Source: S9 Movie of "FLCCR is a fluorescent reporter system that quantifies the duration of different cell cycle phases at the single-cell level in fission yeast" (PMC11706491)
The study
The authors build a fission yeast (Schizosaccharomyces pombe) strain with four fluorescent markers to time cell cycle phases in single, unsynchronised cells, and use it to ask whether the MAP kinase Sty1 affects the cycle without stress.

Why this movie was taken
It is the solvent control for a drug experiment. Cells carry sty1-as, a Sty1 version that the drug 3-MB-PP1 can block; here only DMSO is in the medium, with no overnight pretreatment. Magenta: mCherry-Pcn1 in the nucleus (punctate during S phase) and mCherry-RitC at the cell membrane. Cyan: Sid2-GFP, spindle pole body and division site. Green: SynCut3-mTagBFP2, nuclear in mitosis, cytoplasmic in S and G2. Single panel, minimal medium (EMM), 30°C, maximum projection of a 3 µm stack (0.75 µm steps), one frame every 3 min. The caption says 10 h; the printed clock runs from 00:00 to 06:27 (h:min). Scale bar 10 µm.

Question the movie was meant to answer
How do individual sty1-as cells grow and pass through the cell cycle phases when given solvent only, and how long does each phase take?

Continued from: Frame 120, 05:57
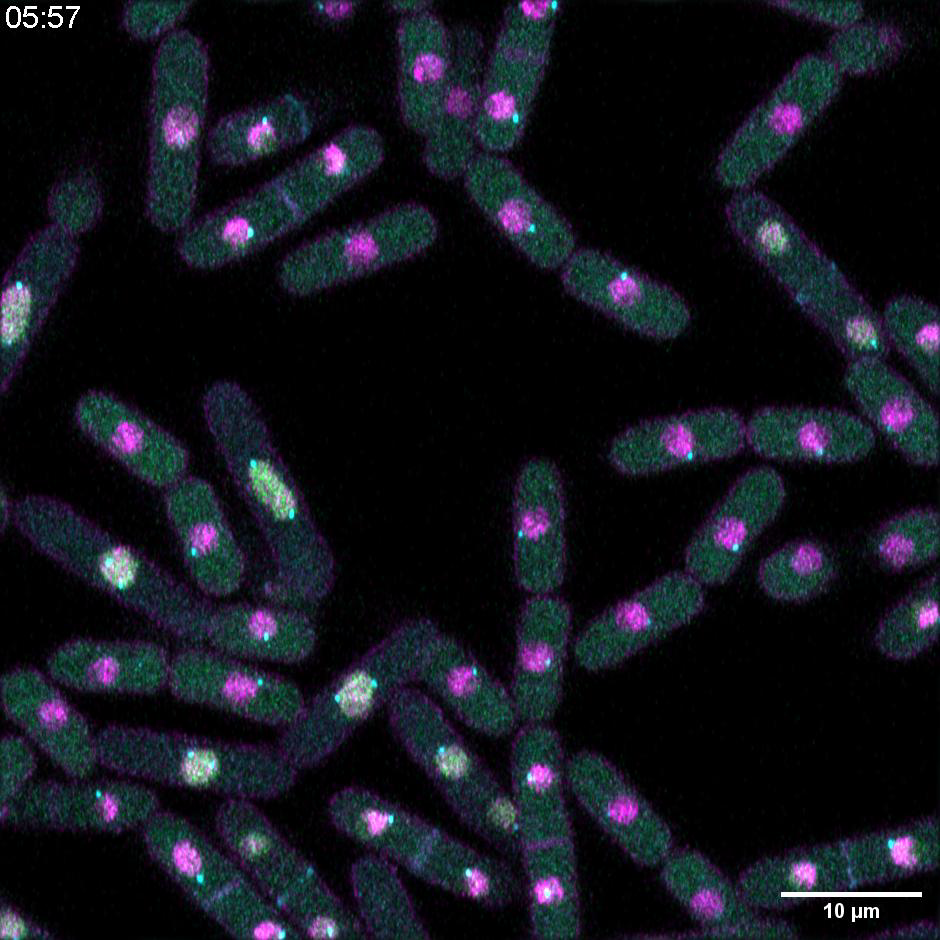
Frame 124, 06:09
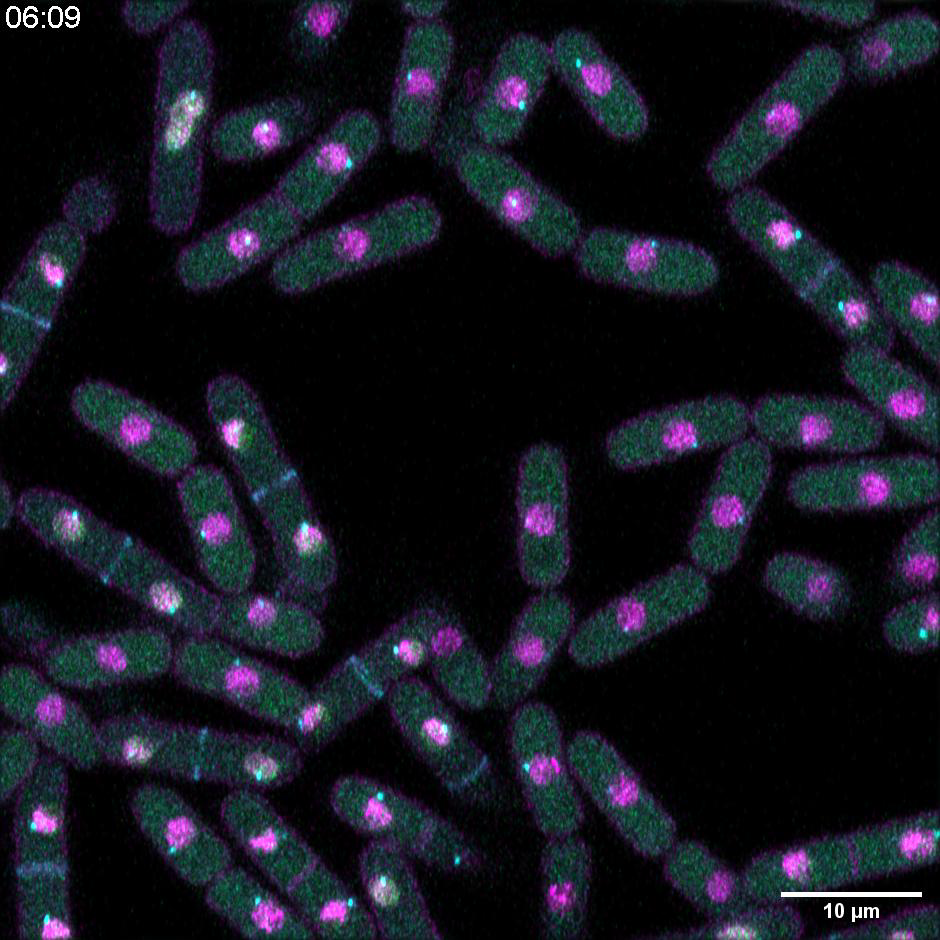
The lower-left cluster runs through anaphase almost in step and starts septation, again fitting a nearly fixed program once Cdk1 is on. The uppermost cell divides its nucleus by 06:00, and its diagonal neighbours follow by 06:03. The horizontal cell goes from an oval nucleus at 06:00 to a streak and then two nuclei by 06:06. Sid2 reaches all four middles by 06:06–06:09, roughly 15–21 min after entry.

In the long upper-right cell, the nuclei recoil from about 9 to 7 µm apart between 06:00 and 06:03 while its Sid2-marked poles turn toward the septum, supporting spindle disassembly. Pcn1 then compacts as SynCut3 leaves. A new upper-left entrant, about 15 µm long, fills its nucleus by 06:03 and now has poles nearly 4 µm apart.

The upright bottom cell's daughters round apart at 06:03–06:06, about 39–45 min after entry, yet their Pcn1 still shows distinct bright spots at 06:06–06:09. S phase therefore probably outlasts separation in this pair, so the evening-out of Pcn1 is not tied strictly to hinging.

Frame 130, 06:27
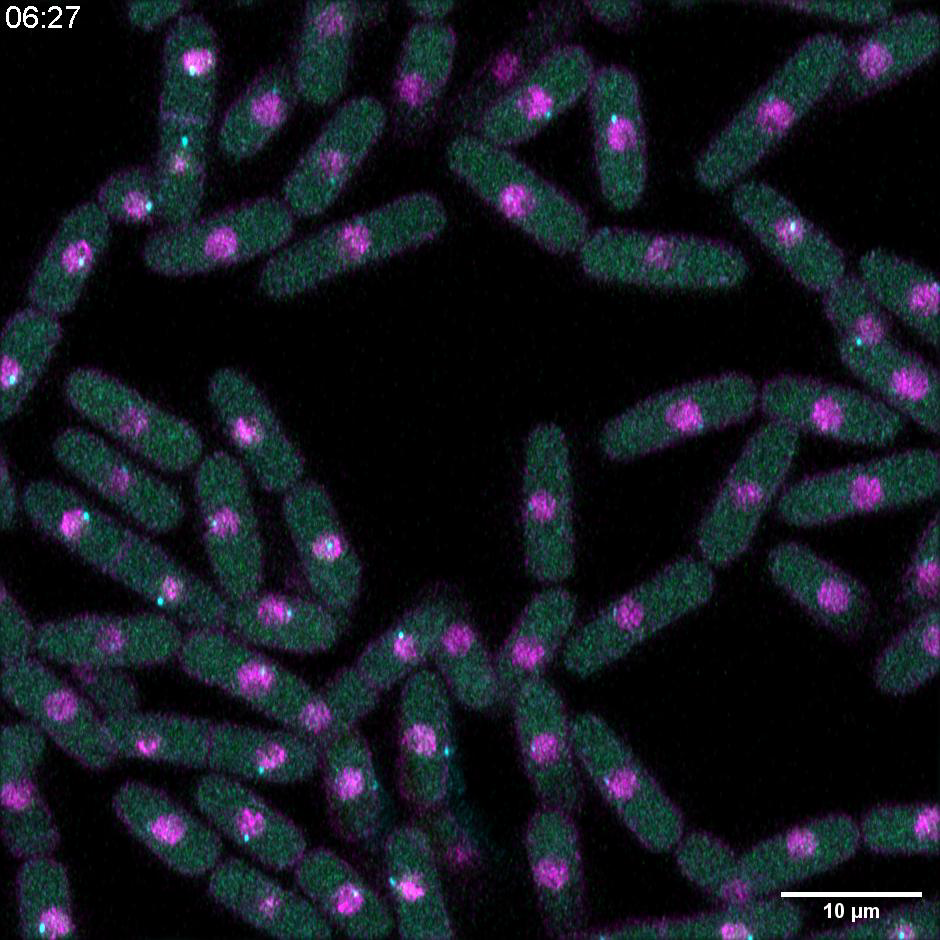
The lower-left cluster finishes septation almost in step, and low Cdk1 returns nearly everywhere: SynCut3 is largely cytoplasmic in the clearly visible cells, with no new clear entry. All four cluster cells lose septal Sid2 by 06:15–06:21, leaving RitC-marked membrane while polar Sid2 persists. The uppermost hinges apart at 06:24–06:27, only about 33–39 min after entry, so separation varies more than earlier pairs suggested, perhaps with how fast the septum is digested. The horizontal cell is still joined, with small lobed Pcn1, compatible with ongoing S phase.

The upper-left entrant divides its nucleus by 06:12 and recruits Sid2 to its middle by 06:18. The signal is nearly gone by 06:27, though tilt may exaggerate this. The long upper-right pair and the left-edge pair also separate.

Pcn1 is now rounder and more even in the upright bottom daughters, supporting S phase ending after they parted. These timings form the solvent baseline; Sty1's effect needs the inhibitor run.

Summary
Fission yeast grow through a long G2 until Cdk1 switches on, then run a nearly fixed division program. Over 00:00–06:27, unsynchronised cells took SynCut3 into the nucleus at roughly 14–18 µm, with clusters around 02:30, 03:15 and 05:00–05:54 and a lull at 04:03–04:24. The nucleus usually stayed round at first. The spindle then drove the Sid2-marked poles from about 4 to 10 µm apart in some 6 min. Sid2 reached the middle about 15–24 min after SynCut3 entry and SynCut3 returned to the cytoplasm. Septal Sid2 was mostly gone by 30–42 min, leaving RitC-marked membrane, and daughters usually hinged apart at about 42–55 min, one pair by 33–39. Pcn1 turned compact, lobed or crescent-shaped in septated cells, then usually evened out around separation, consistent with S phase overlapping septation. Daughters then grew in G2, and several divided again. Staggered entry followed by uniform execution suggests that G2 length sets most of the timing.

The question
The movie answers this partly. With solvent only, sty1-as cells grew and divided without visible arrest. Mitosis and septation can be timed to within a few frames: 02:39 shows round, anaphase and septating cells together, and 05:24 shows Sid2 spots, Sid2 bars and septated cells. S phase is only approximate; Pcn1 shape suggests some 20–35 min, but foci are rarely resolved. G1 cannot be isolated. In ten mother-to-daughter lineages that can be followed, successive SynCut3 entries are about 2 h 05 min to 3 h apart, for example 02:33 to 04:40 and 05:00 in the daughters of the cell with a round nucleus at 02:39, so G2 probably fills over half the cycle. Movement, tilt and focus loss limit tracking and favour short cycles, and Sty1's effect needs the inhibitor run.

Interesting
1. Daughter nuclei recoil by about 1.5–2 µm as Sid2 reaches the septum (02:24–02:27, 06:00–06:03). Spindle disassembly may release the outward push, with microtubules or membrane tension drawing the nuclei back. I am confident of the movement, less of the cause. Tubulin imaging, with spindle cutting or delayed disassembly, would test it.

2. Sid2 sometimes stays bright at only one daughter's pole after leaving the septum (02:39, upper-right pair). Septation signalling may shut down unequally, perhaps by pole age. Confidence is low, since a pole can leave the stack and Sid2 also sits on interphase poles (PMC12132425). Full-depth imaging with an old-pole marker would test it.

3. Sisters may enter mitosis at different times: the daughters of the round-nucleus cell at 02:39 entered about 20 min apart, those of the first cell to enter about 30 min apart, and those of the fifth only about 8 min apart. Unequal birth size or inherited regulators could explain this. Confidence is moderate, because few pairs stay in view. Tracking many sisters' birth lengths and G2 durations, with and without inhibitor, would test it.

